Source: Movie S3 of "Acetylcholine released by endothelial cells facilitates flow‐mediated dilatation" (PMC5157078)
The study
The authors image calcium in large fields of endothelium (the cell layer lining blood vessels) in intact rat arteries, and test with drugs how these cells sense and respond to fluid flow.

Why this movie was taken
It is part of the description of endothelial calcium under different stimuli. A carotid artery from a male Sprague-Dawley rat was cut open and pinned flat, lumen side up (en face). The endothelium was loaded with the calcium indicator Cal-520/AM (greyscale, brighter when calcium rises). Saline flow (1.5 ml/min) was started at about 15 s; acetylcholine (ACh, 100 nM) was later added to the perfusion solution with flow continuing. The caption also gives about 15 s for ACh, probably an error, so rely on the on-screen labels. Single panel, wide-field fluorescence, acquired at 10 Hz; the clock at top right runs from 0 to about 298 s. A title card overlies the opening. Scale bar 50 µm.

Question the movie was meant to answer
How does calcium in the individual cells behave over the recording, and does it differ between conditions or between cells?

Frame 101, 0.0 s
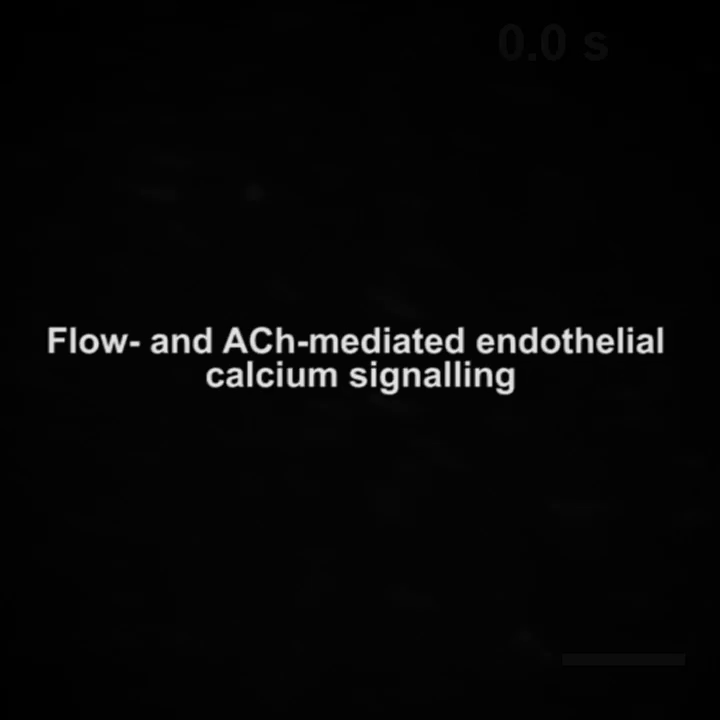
The endothelium is a single sheet of flattened cells, joined edge to edge and usually stretched along the vessel axis, that reads both blood flow and chemical messengers. In arteries generally, ACh acts on muscarinic (mainly M3) receptors, driving phospholipase C to make IP3, which releases calcium from the endoplasmic reticulum; calcium entry can then sustain the signal. Raised calcium switches on nitric oxide synthase and calcium-activated potassium channels, which relax the underlying smooth muscle. How flow raises calcium is less settled: candidates include mechanosensitive channels, released ATP and IP3-linked pathways, and flow also changes how fast agonists reach or leave the surface.

Here the carotid is opened and pinned flat, so pressure and natural vessel curvature are gone, but the cells keep their neighbours. Cal-520 reports each cell's cytosolic calcium, first without flow, then with flow, then with flow plus ACh, so the same cells can be compared across conditions.

At clock 0 s neither stimulus has begun, so the sheet should be at rest. The frame cannot confirm this: the image is still faded under the title, and only a few faint elongated patches, probably single cells, show through. Their dimness therefore says nothing about resting calcium.

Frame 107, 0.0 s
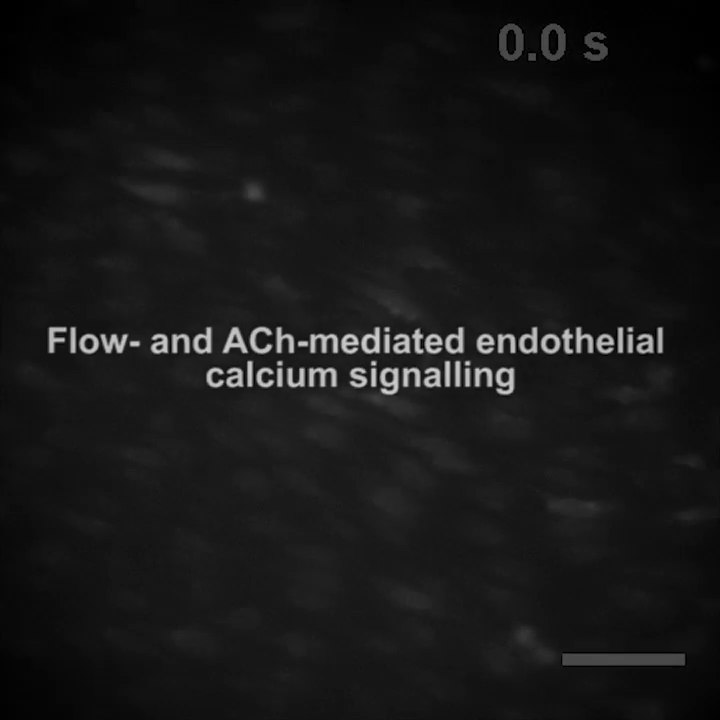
The endothelium has not responded to anything yet. The clock is still at 0.0 s, and the cells, clock and scale bar brighten together, so this is the title fade and not a calcium rise.

What emerges is the resting sheet: many dim, elongated cells lying roughly parallel, as expected of arterial endothelium shaped by long-term flow in the animal, though the vessel axis is not marked here. Most cells give a low, similar Cal-520 signal, in keeping with the low cytosolic calcium that pumps maintain in unstimulated cells. A few elongated cells stand out from their neighbours. They may have higher resting calcium or be caught in spontaneous release, but Cal-520 reads at one wavelength, so heavier dye loading or better focus would look the same. The small, compact bright spot near two of them could be a rounded or damaged cell. Only changes over time within each cell can separate these possibilities.

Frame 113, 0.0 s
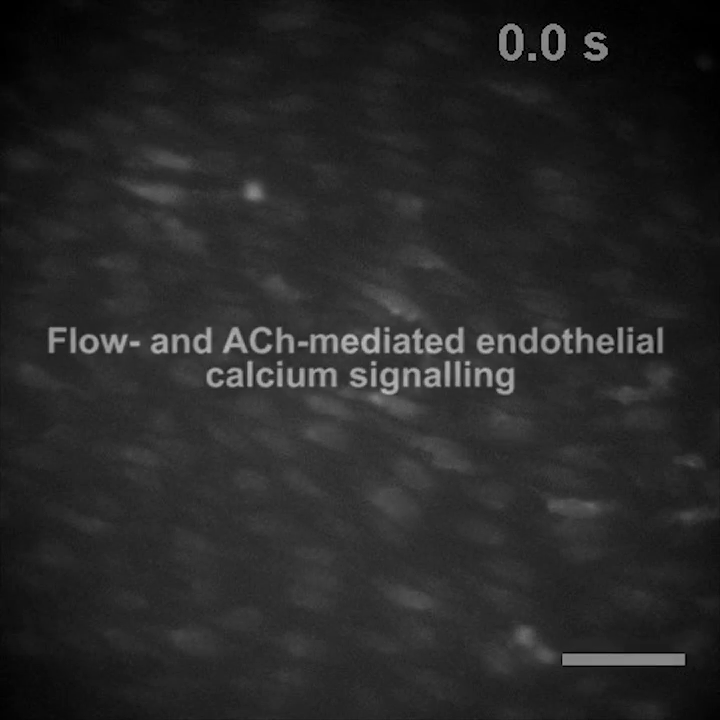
The endothelium is still at its pre-stimulus baseline. The clock has not advanced, and every cell brightens together with the scale bar as the title fades, so no calcium event can be read from this interval.

The clearer view does show how the sheet is built. Many individual cells now appear as separate oval or spindle-shaped patches, roughly 20 µm long, with dim zones between them. Those zones are probably not gaps: endothelial cells are thickest around the nucleus and very thin toward their junctions, so the centre holds more Cal-520 in the light path and the edges contribute little. The same cells stand out as before, scattered among dim neighbours instead of forming one active patch. This scatter could reflect differences in resting calcium, dye loading or cell thickness, and each cell's own baseline will be the fair reference once flow begins.

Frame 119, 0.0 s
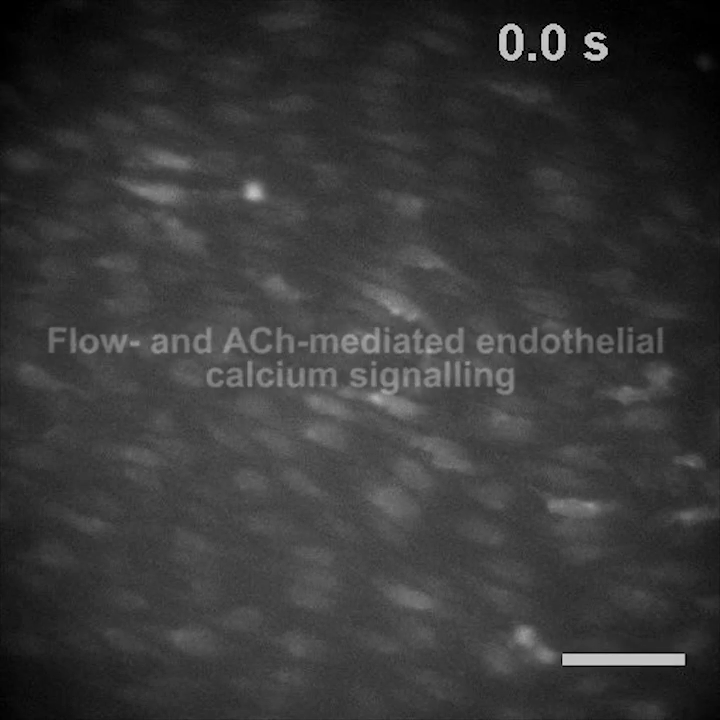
The endothelium has still not changed: the clock stays at 0.0 s, and the cells brighten in step with the scale bar as the title clears. No cell gains on its neighbours, so nothing here suggests a spontaneous calcium rise or a wave passing between cells. Because the clock is stopped, this steadiness also cannot show that the cells are truly quiet.

The sheet now shows a resting signal in many cells across the field, so dye loading appears widespread, and later silence in a visible cell would be hard to blame on missing indicator. The signal fades toward the corners, probably from uneven illumination or focus, so absolute brightness should not be compared between central and peripheral cells.

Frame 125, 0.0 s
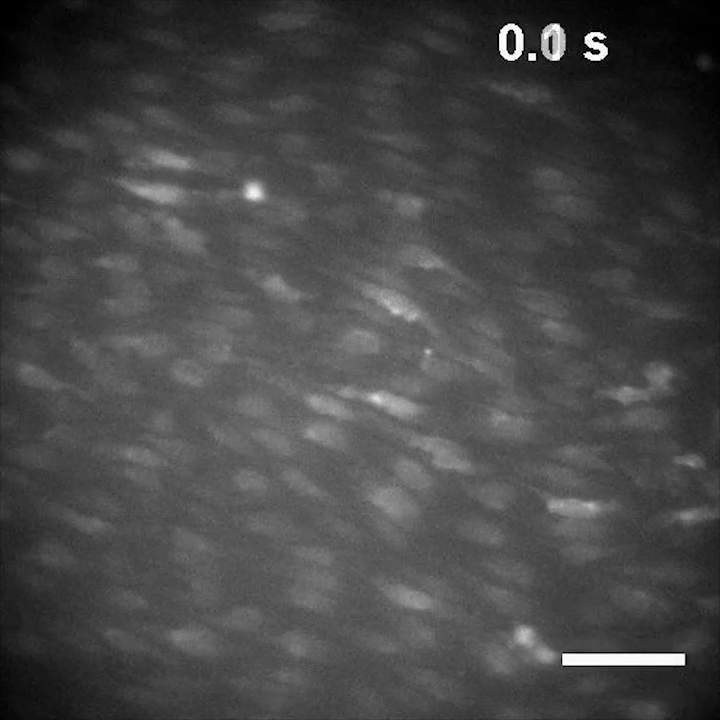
The endothelium is still at rest, and this is the first full view of its baseline. The clock's last digit is only now starting to change, so flow is still about 15 s away. The remaining brightening is shared by the cells and the scale bar, so it is the end of the title fade and not calcium entering the cytosol.

The cells uncovered at the centre carry the same low Cal-520 signal as most of their neighbours, and the same scattered few remain brighter. One bright central cell is strongest at one end in every view. A moving calcium wave would probably have shifted if these views spanned real time, but with the clock stopped they cannot test that. Thicker cytoplasm near the nucleus, or dye trapped in an organelle, could also produce such a fixed spot. From here the clock runs, so a cell that brightens and fades alone can be read as spontaneous release.

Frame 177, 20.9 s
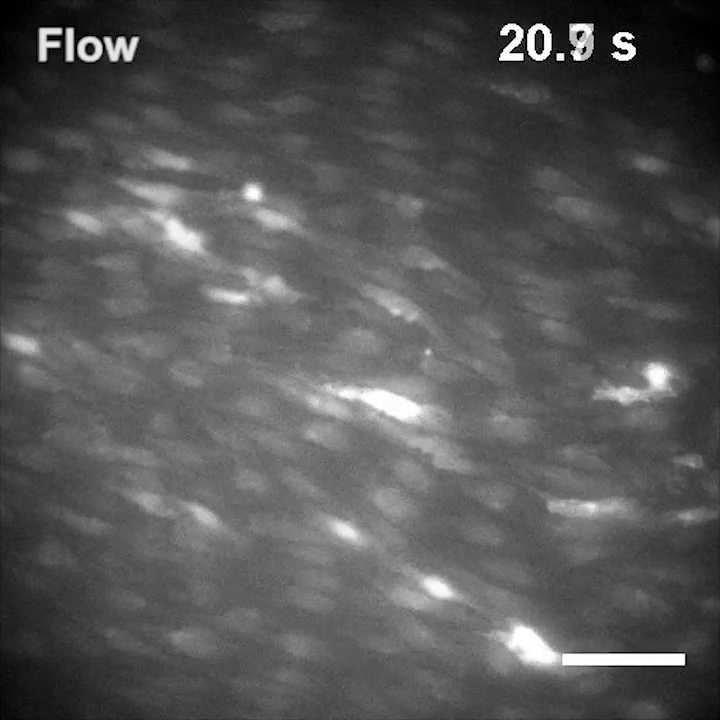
A scattered minority of endothelial cells has begun to raise cytosolic calcium in response to flow, while most of the sheet stays near baseline. The cells were quiet, with no spontaneous release, up to about 19 s; the first rises appear at about 20 s, within 2 s of the on-screen flow label. By 20.9 s about 20 of some 290 resolved cells are much brighter. Their neighbours hold position and brightness, so this is neither tissue movement nor a focus shift.

Such a fast, large rise probably involves IP3-driven store release, calcium entry or both. This movie cannot identify the upstream flow sensor, but in the study's companion carotid recording (Movie S8) the muscarinic blocker atropine silences these flow responses, which suggests that flow acts through locally supplied ACh. Resting brightness does not predict response: several dim cells are now bright, the bright central cell surges, but the bright upper-left pair does not flash. The central cell's bright end stayed fixed through the resting period, so it was not a travelling wave. The compact spot also barely changes, consistent with a damaged cell. Active cells include small groups, but one snapshot cannot show whether calcium signals spread between them.

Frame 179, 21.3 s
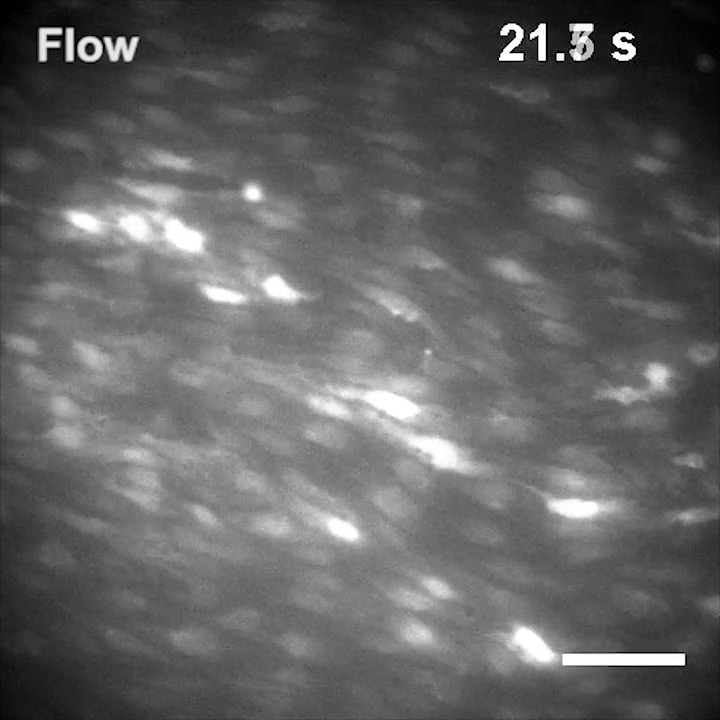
Flow is recruiting more endothelial cells while some early responders already decline, so each cell keeps its own timing. In about 0.8 s the number of strongly raised cells more than doubles, from about 20 to 50: a cell between two active upper-left cells lights up, as does the close neighbour below the central cell. Meanwhile the left-edge cell, the active patch at far right and one lower cell dim markedly, probably as release slows and calcium is pumped back into the ER or out of the cell.

Recruitment beside active cells could mean coupling or shared local sensitivity. Several left-side cells also rise modestly without a strongly active neighbour, and no front crosses the sheet, so independent triggering fits at least part of the response.

Within some cells the signal shifts from a ragged, cell-wide patch to a smooth, bright central oval, clearest in the lower-right elongated cell. Calcium probably rises in the cytoplasm first and then fills the nuclear region, though the thicker cell centre also exaggerates its brightness.

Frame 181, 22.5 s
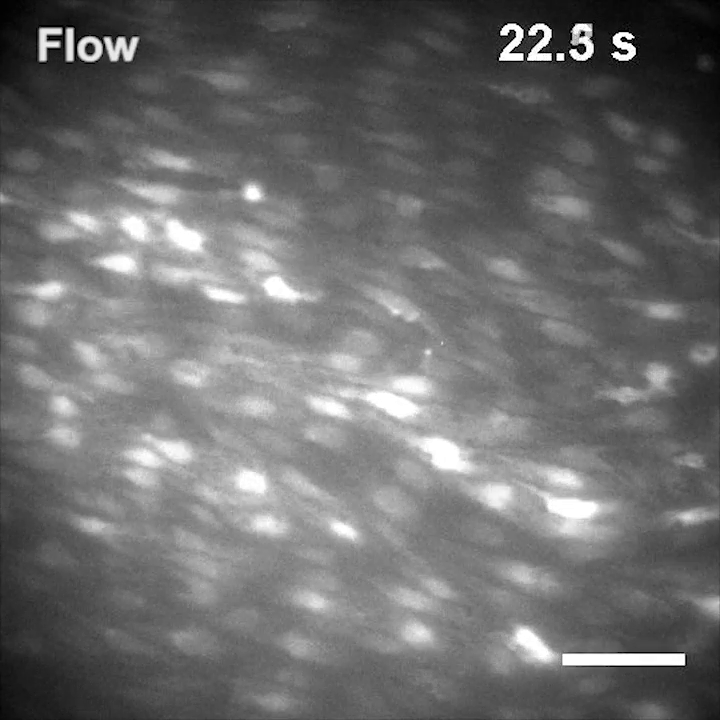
Flow is now recruiting much of the sheet, so the first 20 or so cells were the fastest responders and not the whole flow-sensitive population. In about 0.8 s, dozens more cells raise calcium. Several light up below the upper-left trio, a cluster and a separate strong responder appear at lower left, and others join beside the central pair and at the far right. Many rises are modest, so cells differ in amplitude as well as timing.

New responders appear almost together in widely separated places, some beside active cells and some not. This favours a common stimulus reaching cells with different thresholds or delays, perhaps in IP3 production or store release, over one wave spreading from a source. Local coupling could still contribute within clusters.

The leftmost cell of the upper-left trio and the lower-central responder are already dimming, while the central pair stays bright, though near-saturation may hide changes there. Calcium removal is therefore overtaking supply in some cells while others are only starting.

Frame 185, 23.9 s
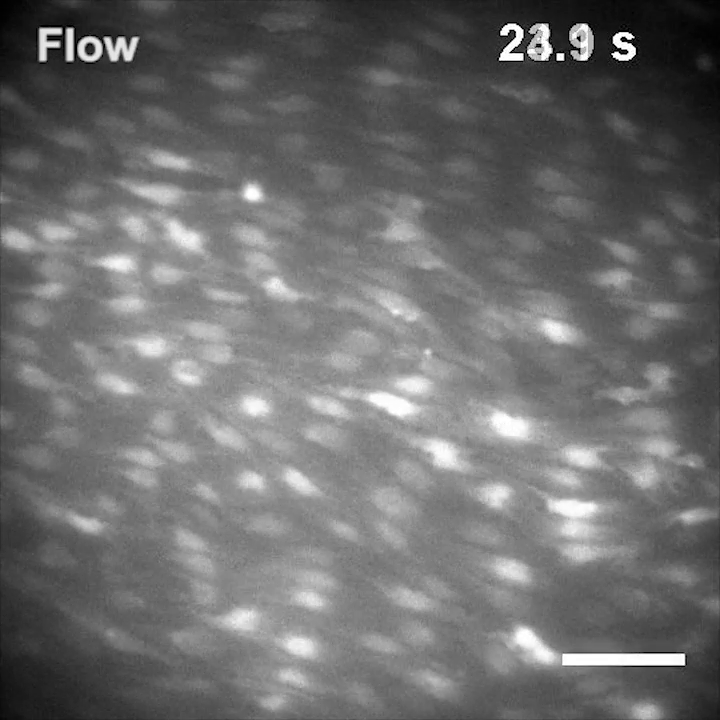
Flow is still recruiting cells, but the sheet's response is now a turnover, with late responders rising as early ones clear calcium. The upper-left cluster has dimmed, as have the lower-central cell and a responder at upper right. Meanwhile, cells rise at the left edge, in the left interior, right of the central pair and along the bottom. These sites are far apart and no continuous front links them, which again favours differing delays to a shared stimulus, although local coupling remains possible.

Decline while flow continues probably means that release has slowed, through IP3-receptor inactivation or store depletion, while pumps remove calcium. It is not uniform: the central pair's upper cell and two lower-right cells stay bright, perhaps through continued release or entry.

The cell right of the central pair goes from a broad, ragged patch to a bright central oval in under a second, supporting the earlier idea that the nuclear region fills after the cytoplasm. One left-side cell instead shows a dimmer centre within a brighter rim, so this pattern is not universal.

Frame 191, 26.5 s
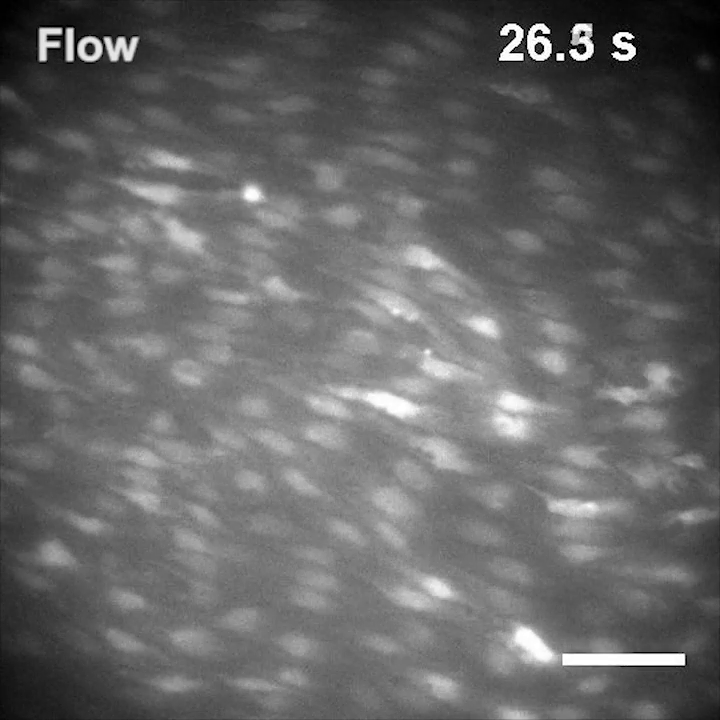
The endothelium has passed the peak of its first flow response: the sheet's average signal was highest near 23 s, and across the left and lower sheet calcium clearance now outpaces recruitment. Cells at the left edge, in the left interior and along the bottom have dimmed within about 2.6 s, although flow continues. The fast transient is therefore brief in most cells, fitting store release that shuts off while pumps work. Calcium does not return to rest, however. The lower-right elongated cell and the central pair's lower cell sit well above their resting level, and the typical cell is still over a third brighter than before flow, partly through out-of-focus light from neighbours. Continued release or entry probably supports this raised floor.

Late responders still appear, now mostly above and right of the central pair, with others at lower left and low centre. Right of the pair, one cell brightens further, then fades as the cell touching it rises about 1–2 s later. That order would suit local coupling, but a longer delay to the same stimulus would look identical, and other late cells rise without such a partner.

One lower-right cell goes from ragged patch to bright oval and fades within about 2 s, again suggesting cytoplasm-first filling. The central pair's upper cell stays bright, so duration varies too.

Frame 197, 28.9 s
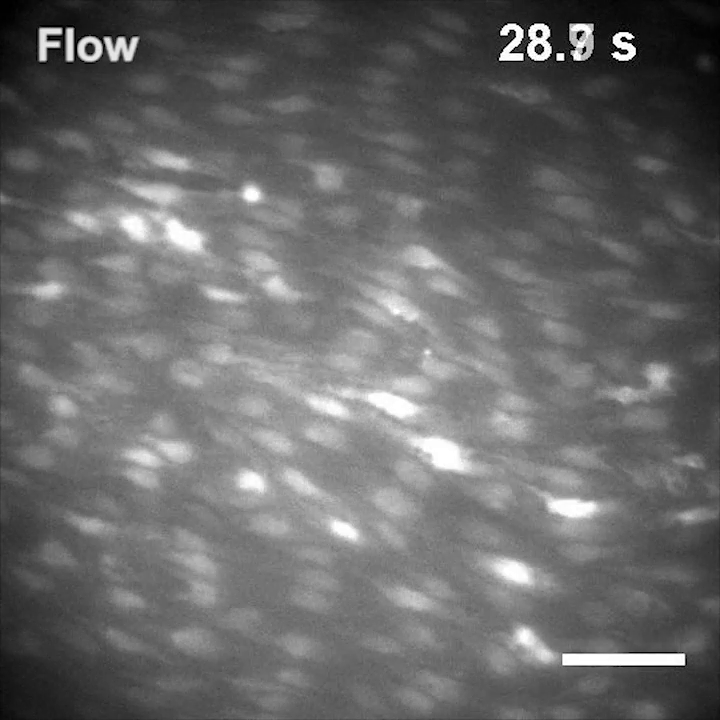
The endothelium's flow response is becoming repetitive: cells that had fired and dimmed now release calcium again, about 6–7 s after their first rise. The central pair's lower cell, faded at 26.5 s, surges within about 1.5 s, and the upper-left cluster, dim since about 23.9 s, also brightens again. Enough cells fire again that the sheet's average shows a second, lower peak near 29–30 s, because flow started them all at about the same time. Recovery within seconds argues against full store depletion. Repeated release more likely reflects calcium feedback on IP3 receptors, with pumps refilling the ER between rises.

The upper-left cluster brightens from its leftmost cell toward its right-hand cells, and the leftmost fades first, so local spread is possible there. Elsewhere, lower-central, lower-left and lower-right cells rise without a joining front, while those above and right of the central pair fade, so the second round is only loosely aligned.

The lower-central cell brightens first along its elongated body, then becomes a compact bright oval, again fitting cytoplasm-first filling.

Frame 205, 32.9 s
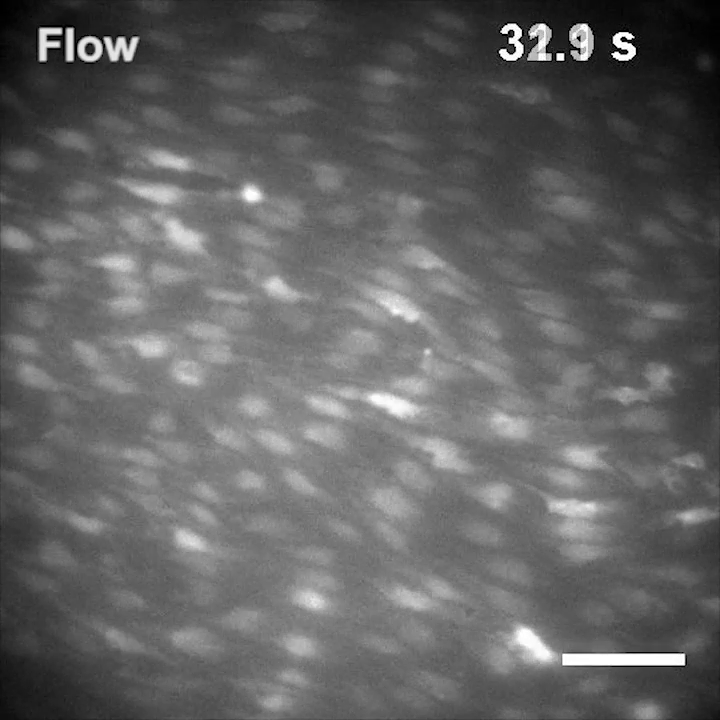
The endothelium is in a dip between rounds of its flow response: the strong release events near 29 s are mostly being cleared, while other cells take their turn at lower amplitude. Within about 1.6 s, the central pair's lower cell, the lower-central cell and one lower-right responder dim sharply, so removal by pumps takes only a second or two. The upper-left cluster dims too. They do not fall all the way: the pair's lower cell and the elongated cell stay clearly above their resting level, so the pulses ride on a raised floor.

The cell beside the scale bar goes from brightness concentrated at one end to an intense cell-wide rise near 30.5 s, then shrinks toward a compact bright core by about 32 s, where the clock reads. This suggests release that begins locally and engages the whole cell, with thin edges losing visible signal first.

Cells near the central pair's lower member and above and below the bright right-side cell rise as those partners fade, which would suit local coupling. However, new responders at far left, lower left and low centre lack such partners, so asynchronous, independent release still explains much of the pattern. The upper-left resting-bright pair shows no distinct transient, only a modest rise shared with its surroundings.

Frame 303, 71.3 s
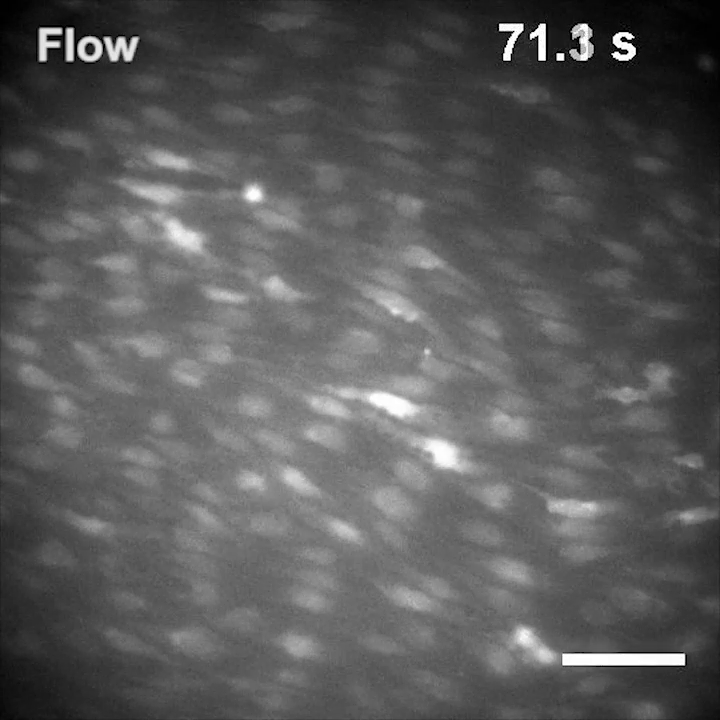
The endothelium keeps pulsing under steady flow, but fewer cells take part and they pulse more slowly. About 160 of some 290 resolved cells fire at least once between 34 and 50 s, and 134 between 50 and 70 s, while the rate of pulses over the field falls by about a third. Many of these are regular oscillators: the central pair's lower cell peaks near 36, 43, 52, 61 and 70 s, its interval lengthening from about 7 to 9 s, while the cell beside the scale bar fires every 6 s or so. Because their phases have drifted apart, one view catches only a few cells bright.

Flow also holds calcium up between pulses. The typical cell remains about 20% above its pre-flow signal, some of it out-of-focus light, and the pair's upper cell stays near the display ceiling with brief dips, far above its resting brightness, so its signal is a prolonged response.

Lengthening intervals with lower peaks would fit falling IP3 production as the flow response adapts, each cell's store still cycling through release, receptor feedback and refilling. Separate cells below left of the pair and at far left are raised at 71.3 s with no front joining them.

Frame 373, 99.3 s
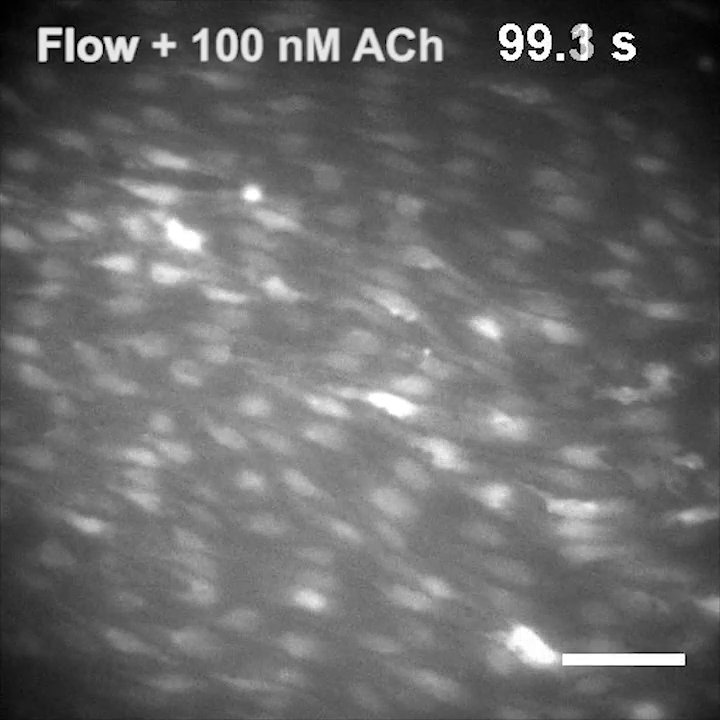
The endothelium is starting a second, broad round of calcium release as ACh arrives, against a background of slow pulsing under flow alone. Between 70 and 95 s about a third of the resolved cells still fire, each at long intervals: the central pair's lower cell peaks near 82 and 88 s, the lower-right elongated cell near 76, 86 and 94 s, and the cell beside the scale bar every 6 s or so.

The ACh label appears at about 95 s, and from about 97 s many cells rise: the pair's lower cell and the upper-left cluster first, then cells just below the cluster, several to the right of the central pair, and others along the bottom. By 100 s about half the cells have risen. The elongated cell and the scale-bar cell are each emerging from a dip left by their own flow-driven cycles. ACh is probably raising IP3 through muscarinic receptors, reactivating stores that flow had not left empty.

Recruitment is scattered, with no direction across the sheet. Cells that answered flow early tend to answer ACh early too, so sensitivity to the two stimuli looks partly shared. The resting-bright pair barely changes.

